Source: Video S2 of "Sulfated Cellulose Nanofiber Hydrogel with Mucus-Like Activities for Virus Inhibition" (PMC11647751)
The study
The authors make sulfated cellulose nanofibers and gel them with calcium into a mucus-like hydrogel, then test how these materials affect herpes simplex virus-1 (HSV-1) and SARS-CoV-2 in cell culture.

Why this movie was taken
It is the control, without hydrogel, for companion movies in which a sulfated or an oxidized cellulose hydrogel is present. Vero E6 cells are exposed to HSV-1 engineered to carry GFP under an immediate-early CMV promoter, so infected cells express GFP (bright green). The paper discusses these movies with its transwell experiment, where virus is added above a 3 µm-pore membrane over the cells; whether an insert was in place during this filming is not stated. Single panel; the green signal appears over what looks like a transmitted-light view with an overall green tint. The label reads "Control, 0 - 72 h"; the caption gives 72 h at 15 min, taken as the interval between images. No scale bar is visible.

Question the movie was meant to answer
Without hydrogel, does GFP signal appear in the cells over 72 h, when and where, and does the cell layer change?

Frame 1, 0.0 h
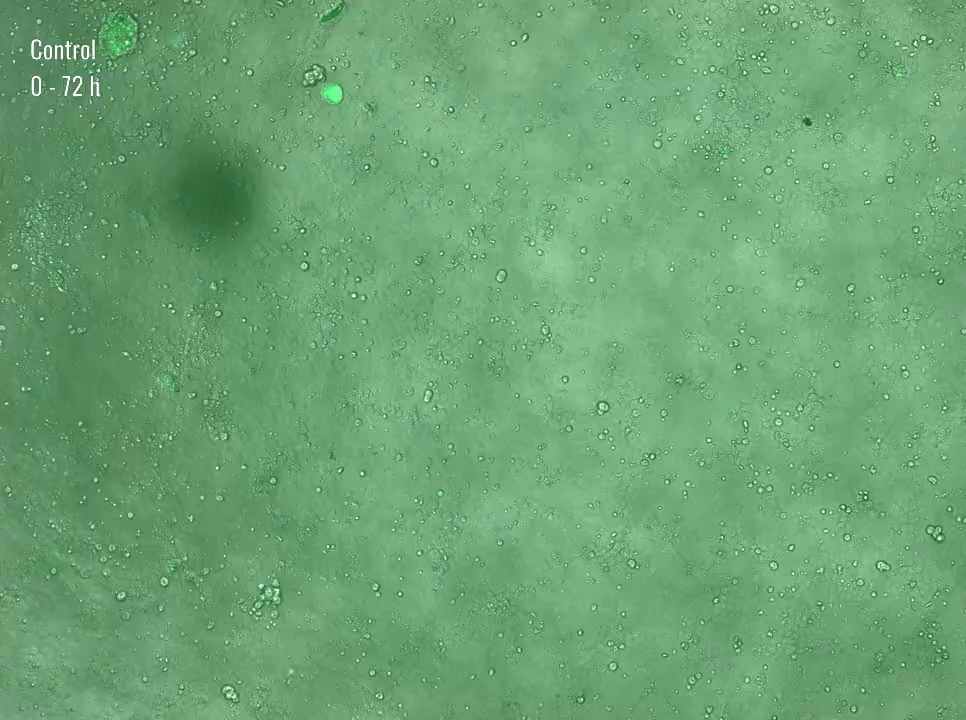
Vero E6 cells are kidney epithelial cells from African green monkey that grow as a flat, adherent sheet and, from other work, cannot make type I interferon, so they put up little resistance to HSV-1. The virus typically attaches to heparan sulfate on the cell surface, binds entry receptors such as nectin-1, fuses, and sends its capsid along microtubules to the nucleus. There the CMV promoter can drive GFP within hours, before progeny virus is made, so GFP marks a cell that has received and begun expressing the viral genome. With no sulfated hydrogel to act as a decoy for virus, this control asks how freely infection starts and passes between cells.

At the start, the cells appear to form a continuous, low-contrast sheet with no obvious gaps, though individual borders are hard to resolve. Granular patches are probably perinuclear cytoplasm or debris, and the many small refractile spheres and few clumps are probably loose, dying or dividing cells and fragments. No widespread GFP expression is visible. One compact, intense body and a speckled patch near the upper edge already shine; if filming began at virus addition, this is too early for new GFP, so autofluorescent dead cells or debris are likelier, although earlier exposure cannot be excluded.

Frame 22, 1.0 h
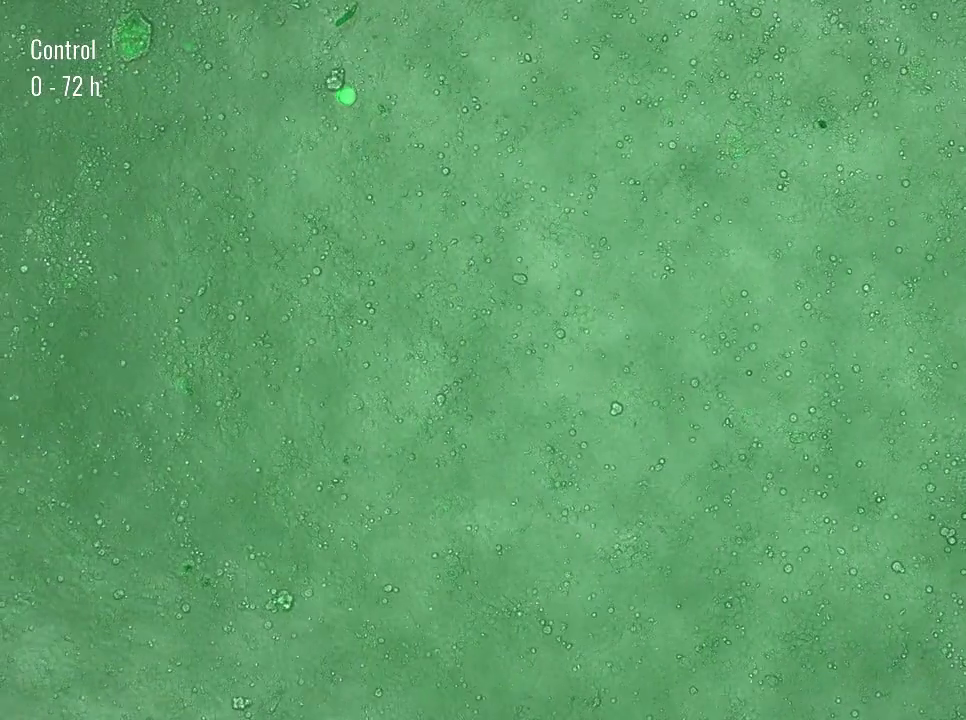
The cells are probably still in the silent opening phase of infection. No new GFP-positive cell stands out by 1 h, and the sheet has not retracted, opened gaps or begun to round up. The slightly stronger overall green is diffuse rather than confined to cells, so it does not report promoter activity. In other cultures, HSV-1 can enter within this first hour and its capsids begin reaching the nuclei, but GFP must still be transcribed, translated and folded before it shines. The lack of new signal therefore cannot tell us whether virus has already entered, or whether it has even reached the cells if an insert slows its arrival.

The compact bright body and the speckled patch persist without clear spread to neighbours, which fits autofluorescent dead cells or debris better than a growing infection focus. The dark, blurred spot that vanishes was probably an out-of-focus object, not a gap that the cells closed.

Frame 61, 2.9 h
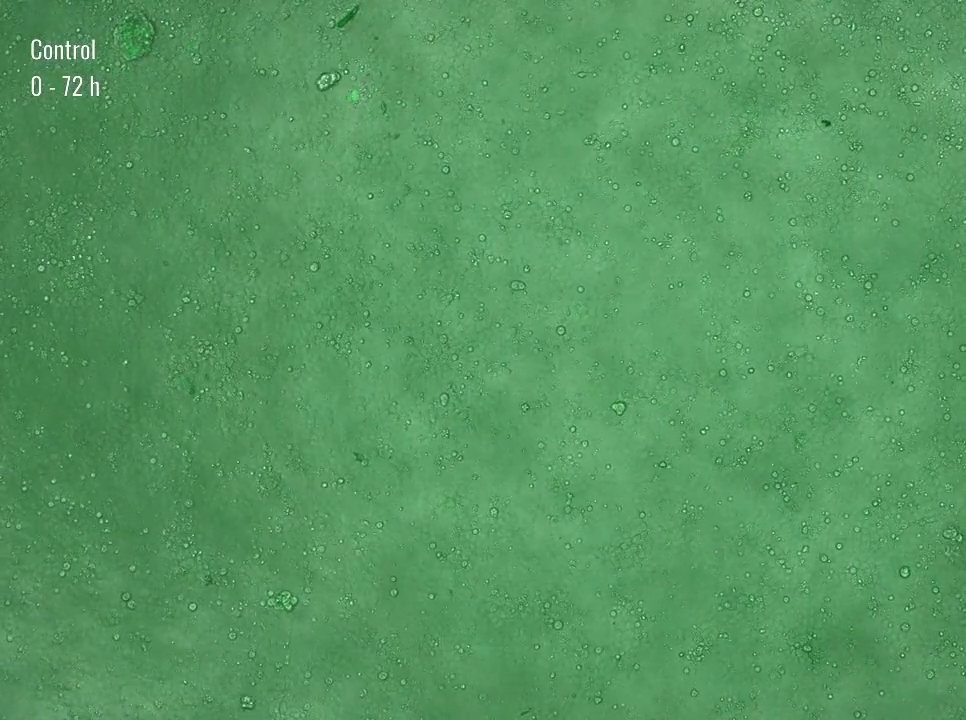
The cell sheet remains in the phase before detectable reporter expression: no attached cell has switched on visible GFP by 2.9 h, and the sheet stays continuous without rounding or gaps. In other cultures, the immediate-early CMV promoter can already be active by now if virus has reached the nuclei, but enough GFP must mature to rise above the diffuse background, so this silence does not exclude infection.

The two fluorescent objects present from the start behave differently. Both dim together between about 1.2 and 1.5 h, which is probably a shared imaging change or bleaching. After that the speckled patch holds nearly steady, while the compact body goes on dimming, becomes lumpy by 2.5 h and shrinks to a small, irregular remnant by 2.9 h. It is probably a dying cell whose membrane has failed, letting a soluble fluorophore escape, though a shift out of focus could contribute. Such loss fits stable autofluorescent debris less well than I suggested earlier and leaves open a cell that already carried GFP. No neighbour lights up as it fades, so there is no visible sign of infection spreading from it.

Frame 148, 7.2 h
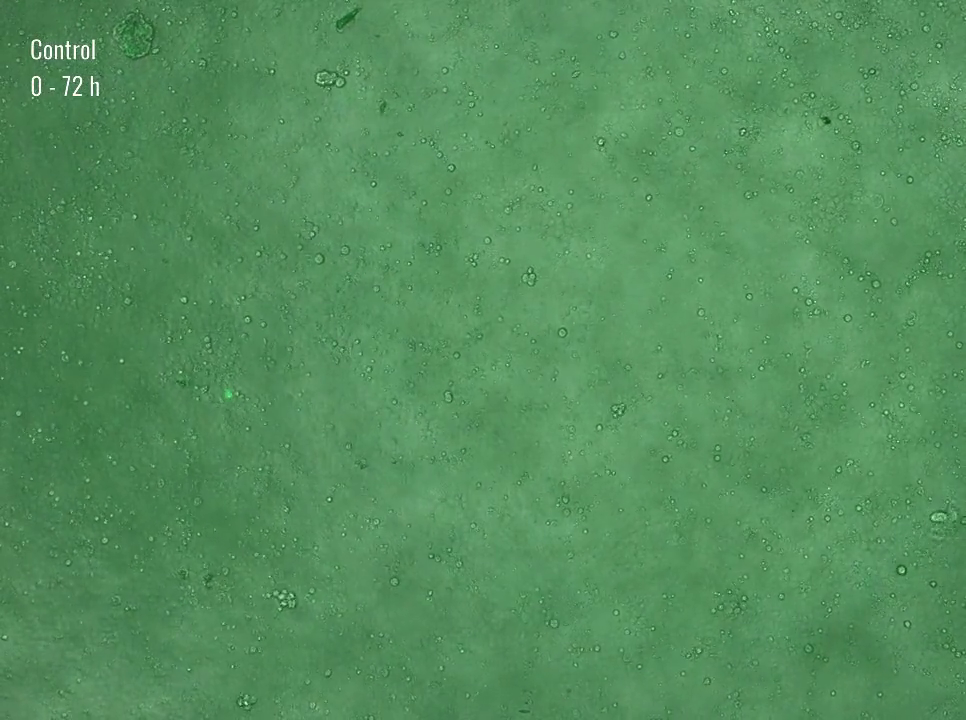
A cell has probably begun expressing the viral genome: beside the granular patch in the left part of the sheet, a faint, diffuse, cell-sized GFP signal appears at about 6 h and rises in the same place to a compact, clearly brighter one by 7.2 h. This steady local rise fits GFP accumulating and maturing in one attached cell better than debris drifting in, though its small size leaves open a rounded cell. The timing suits a first-round infection. In other Vero cultures the earliest HSV-1 progeny appear at about 5 to 6 h, and a newly infected neighbour took about 4 h more to express viral protein (PMC10002666), so this cell was probably infected by incoming virus. That only one cell lights up suggests that few virions have so far started productive expression here.

The older fluorescent body fades out by about 5 h with no GFP appearing around it, further weakening the stable-debris idea. The sheet remains continuous, without retraction or spreading rounding, so there is no visible cytopathic effect yet.

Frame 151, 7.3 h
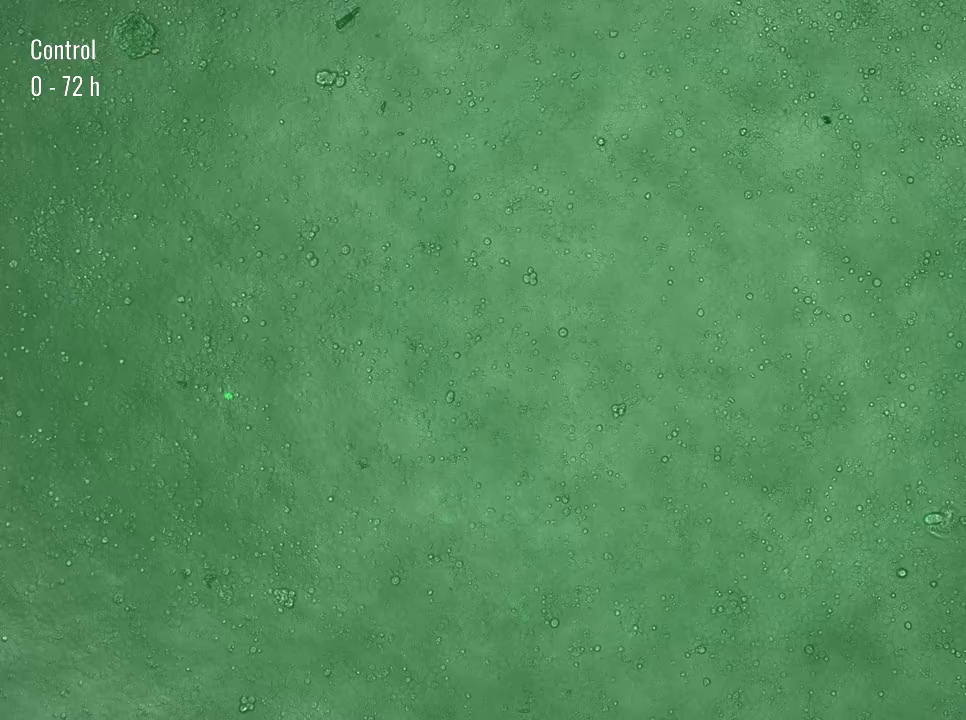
The infection shows no definite advance over these few minutes. The one GFP-positive cell candidate beside the granular patch stays compact and bright in the same place, which supports a cell retaining its reporter over a drifting fragment, although a rounded, loosely attached cell remains possible. Its immediate neighbours stay dark, so there is no visible cell-to-cell spread.

Two very faint, diffuse patches of green now sit within the sheet below its centre. They could be attached cells whose GFP is just rising above background, as expected if separate incoming virions started expression slightly later. They are barely above the uneven background, however, and need to persist and brighten before they count as infected cells.

The sheet's granular texture looks crisper throughout, probably because of focus or video compression rather than a cell response. The sheet remains continuous, with no new rounding or retraction to indicate a cytopathic effect.

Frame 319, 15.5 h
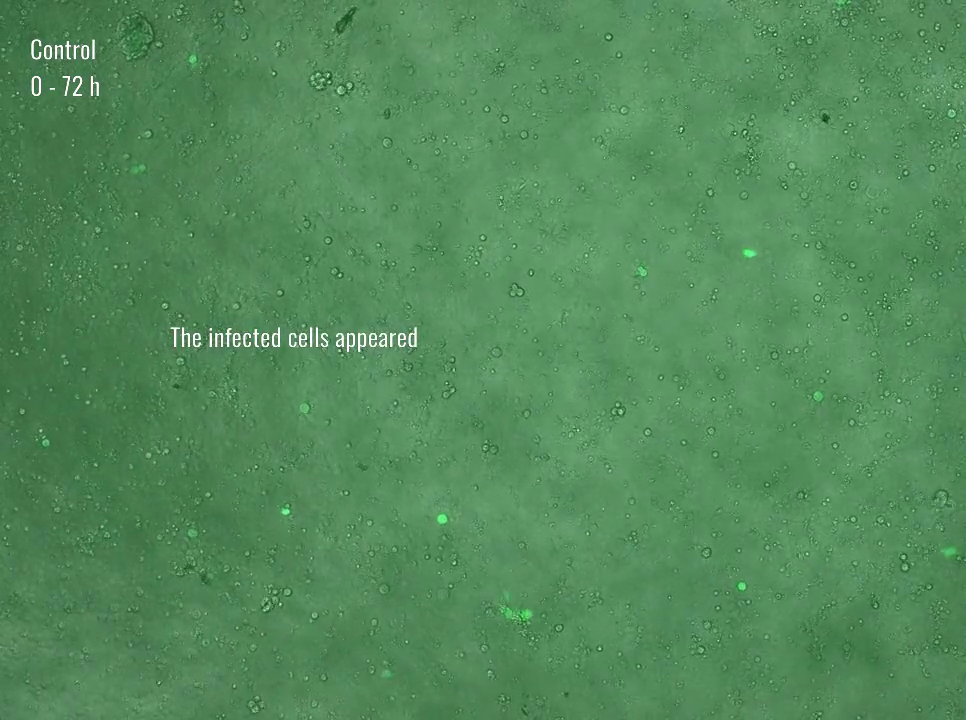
Infection has now taken hold at scattered points: about fifteen separate sites hold GFP by 15.5 h, most switching on between roughly 8 and 13.5 h with dark neighbours between them. This spacing and staggered onset fit incoming virions starting expression independently; even in synchronised Vero infections with this promoter, onset varies by more than 3 h (PMC5671993). The latest sites could instead be a second round.

Both faint patches from 7.3 h prove real. The upper one brightens by 10 h, shows two touching lobes at about 12 to 13.5 h, then becomes one smooth disc by 14 h. An isolated cell toward the lower right passes from a flat patch at 10.5 h through a speckled form at 12 h to a disc by 13.5 h. Both are probably early cytopathic rounding, perhaps with blebbing on the way, as infection dismantles cytoskeleton and adhesions. The lower patch instead speckles at 11.4 h and almost disappears by 12.8 h. Flat GFP returns there from about 14 h and becomes adjoining blobs at 15.5 h, possibly neighbours infected by its progeny, the first hint of local spread.

The first compact signal breaks into speckles at 7.9 h and is gone soon after, much as the lower patch was lost, so it was probably an infected cell that died early, with no neighbour lighting up. The sheet itself remains continuous.

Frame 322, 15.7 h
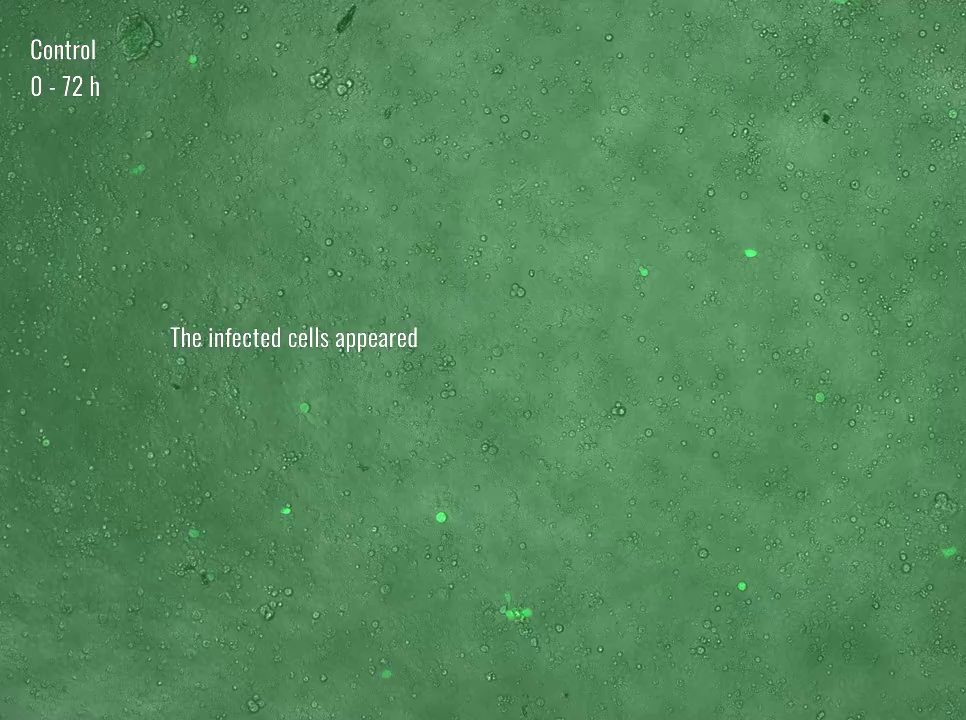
The infection holds its ground over these few minutes: the same scattered cells keep their GFP, no new isolated cell clearly switches on, and the sheet stays continuous. This is expected, because reporter build-up and the next round of virus production take hours.

The most informative site is the lower cluster, where the adjoining GFP now separates into several cell-sized bodies, with fainter ones at its upper side. The sharper view probably owes more to focus or compression than to a change in the cells, but it supports a group of infected neighbours over one spreading cell. Their unequal brightness would fit cells at different stages of expression, as when progeny pass from a first infected cell to those touching it. Simultaneous infection by incoming virus, or fragments of a dying cell, remain possible.

The rounded GFP-positive cell above the cluster stays smooth and bright, so its membrane probably still holds the soluble GFP despite the rounding.

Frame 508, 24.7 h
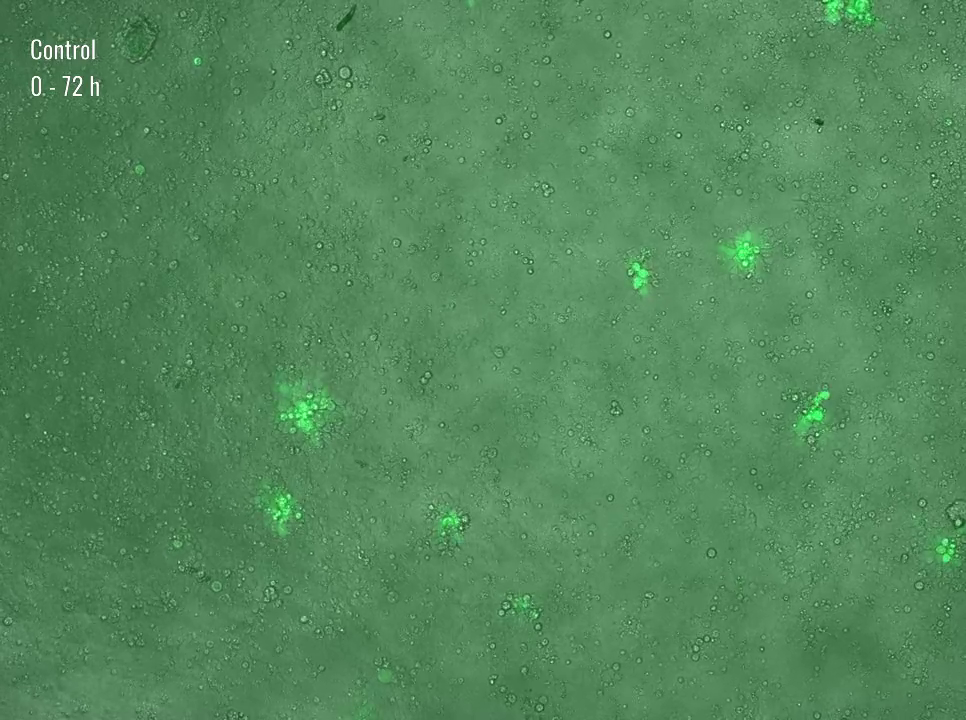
The infection has moved from scattered single cells to local spread, with most GFP-positive sites growing into small plaques. Around the left-hand founder, flat neighbours show faint GFP from about 16 h. Rounded bodies gather there by 20 h, and by 24.7 h a crowded, rounded core sits inside a fringe of dimmer, flatter cells. That gradient fits older infections rounding up at the centre while newly infected cells start expression at the edge. The smooth rounded cell above the lower cluster likewise gains a flat GFP-positive neighbour by about 17.6 h; its disc breaks up at 22.5 h and a clump takes its place.

Growth around existing founders, with the sheet between them still dark and continuous, supports progeny passing to adjacent cells and weakens simultaneous infection. HSV-1 can cross cell contacts with help from glycoprotein I (PMC9045375), but virus released nearby would look similar.

Not every site expands. The isolated rounded cell toward the lower right shrinks and fades by about 23.5 h. At a small site beside the left-hand plaques, a flat cell lights up at 18 h, rounds up by 21 h and then loses almost all GFP within one 15-min interval at about 22 h, leaving faint fragments, which fits sudden lysis or detachment. The lower cluster also dims, probably as dying cells leak GFP or detach.

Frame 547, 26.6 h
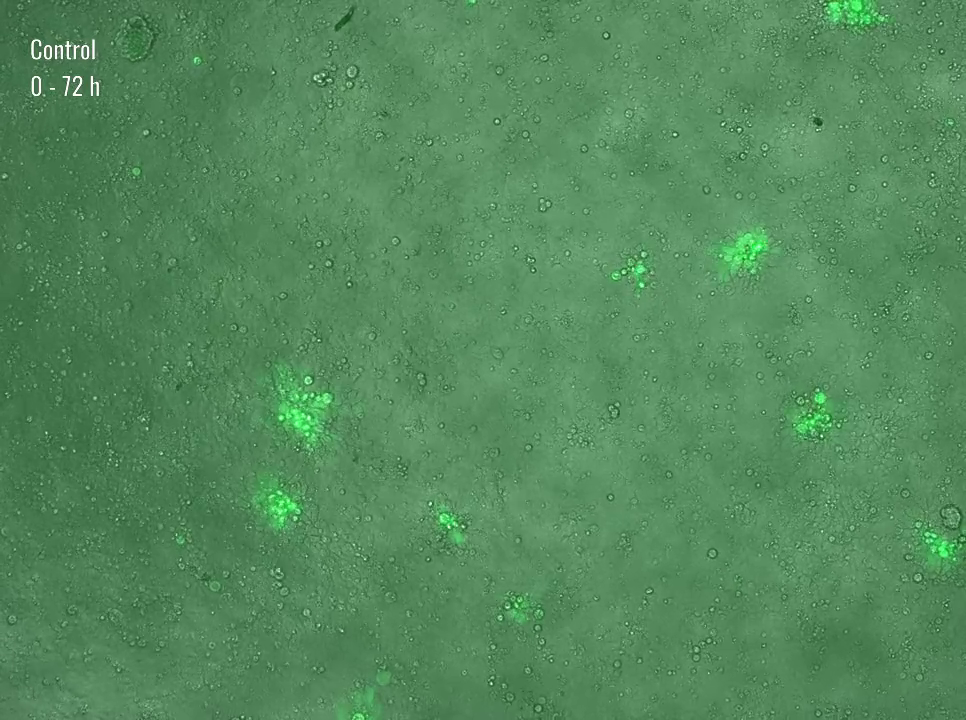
The plaques keep growing outward while their centres round up, so both the front and the cytopathic effect advance within two hours. At the largest left-hand plaque, flat cells along the upper and lower edges gain GFP while rounded bodies crowd the core, as expected if progeny virus keeps reaching the surrounding ring of cells. The right-edge plaque also gains a dim flat fringe, and flat GFP-positive cells brighten at the bottom margin from about 25.5 h.

The two small central sites are still active. A flat neighbour brightens beside the upper clump from about 25.5 h, and modest diffuse GFP returns at the lower cluster, so its earlier dimming was not the end of infection there.

The small upper-middle focus takes another course: between about 25.2 and 25.8 h its compact mass comes apart, one rounded cell separating first, into scattered small round bodies with less total GFP. Such a fast change is probably infected cells lysing or losing adhesion, with no clear new fringe yet. Away from the plaques, the sheet remains continuous and mostly GFP-negative.

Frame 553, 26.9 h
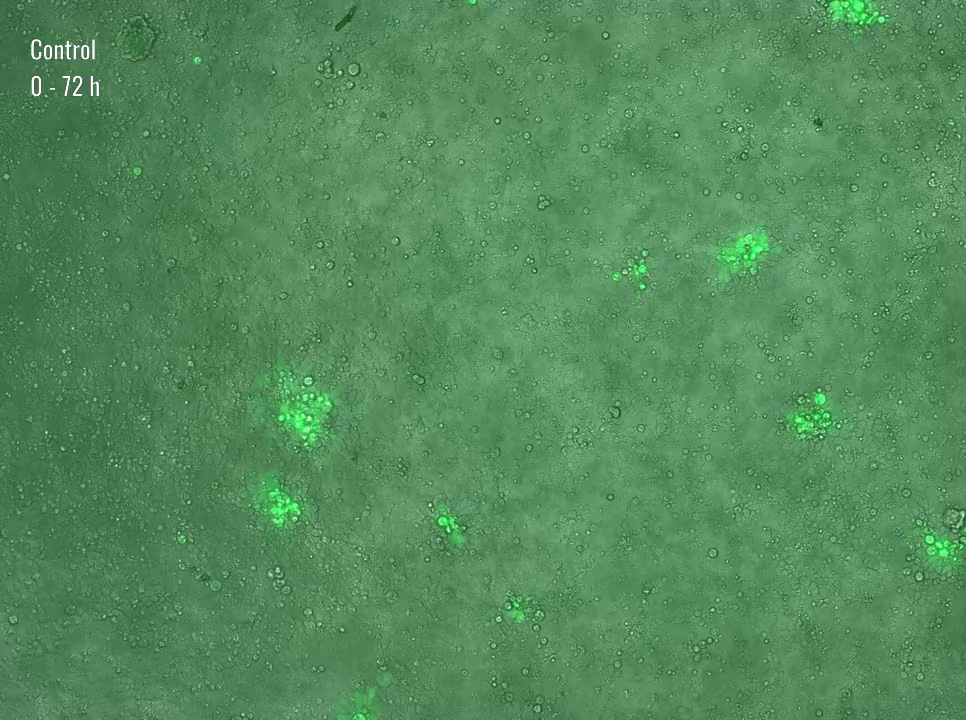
The infection shows no definite advance over this quarter hour: each plaque keeps its rounded core and dim fringe, no new isolated cell switches on GFP, and the sheet between plaques stays continuous. A ring of newly infected cells needs hours to build up reporter, so a pause this short does not mean spread has stopped.

The small upper-middle focus is the most informative. Its scattered round bodies stay almost in place and several still hold GFP, so those have probably kept intact membranes and remain loosely attached to the sheet or to each other. That favours rounding and loss of adhesion over complete lysis for these survivors, although other members of the mass may have burst or floated off. Its flat neighbours remain dark.

In the larger plaque beside it, a dim flat cell at the lower edge is easier to separate from the core, but the whole sheet looks crisper, so this is not clear evidence of rising expression.

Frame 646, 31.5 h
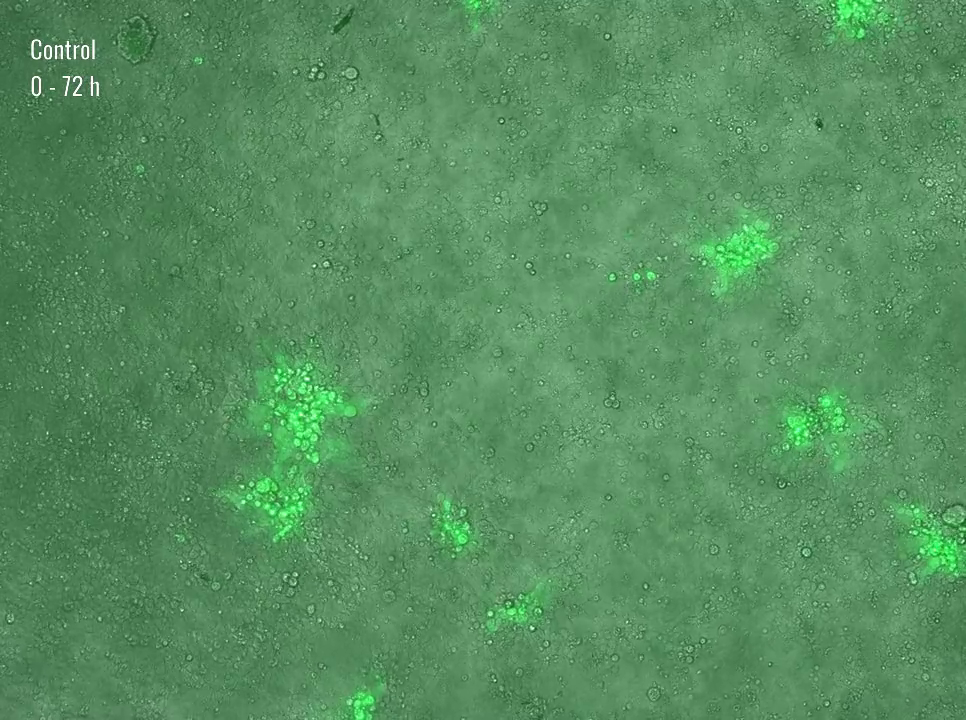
The plaques now enlarge by whole rings of cells, raising the GFP-positive share of the field from about 3% at 27 h to 5% at 30 h, and the two on the left have nearly merged. Flat cells between them gain GFP from about 29 h, leaving only a dim bridge by 31.5 h. Progeny from both sides probably infect the same strip of cells. On the upper plaque's right edge, a dim patch at 27.7 h becomes a bright, rounded body by about 30 h, supporting the idea that cells express GFP while flat and round up within hours.

The plaque at right gains flat GFP-positive cells on its far side while its core parts into two clusters by about 30 h, probably as rounded cells die, detach or pull apart. The lower cluster dims at about 28.4 h without going dark, then brightens again through flat neighbours, so infection outlives its first hosts there. The upper-middle focus, in contrast, is down to a few bodies with no fringe and has probably stalled.

No isolated new founder is clear inside the sheet, but a plaque at the top margin pushes into view, with flat GFP-positive cells ahead of it by 30.5 h. Spread is still mainly local.

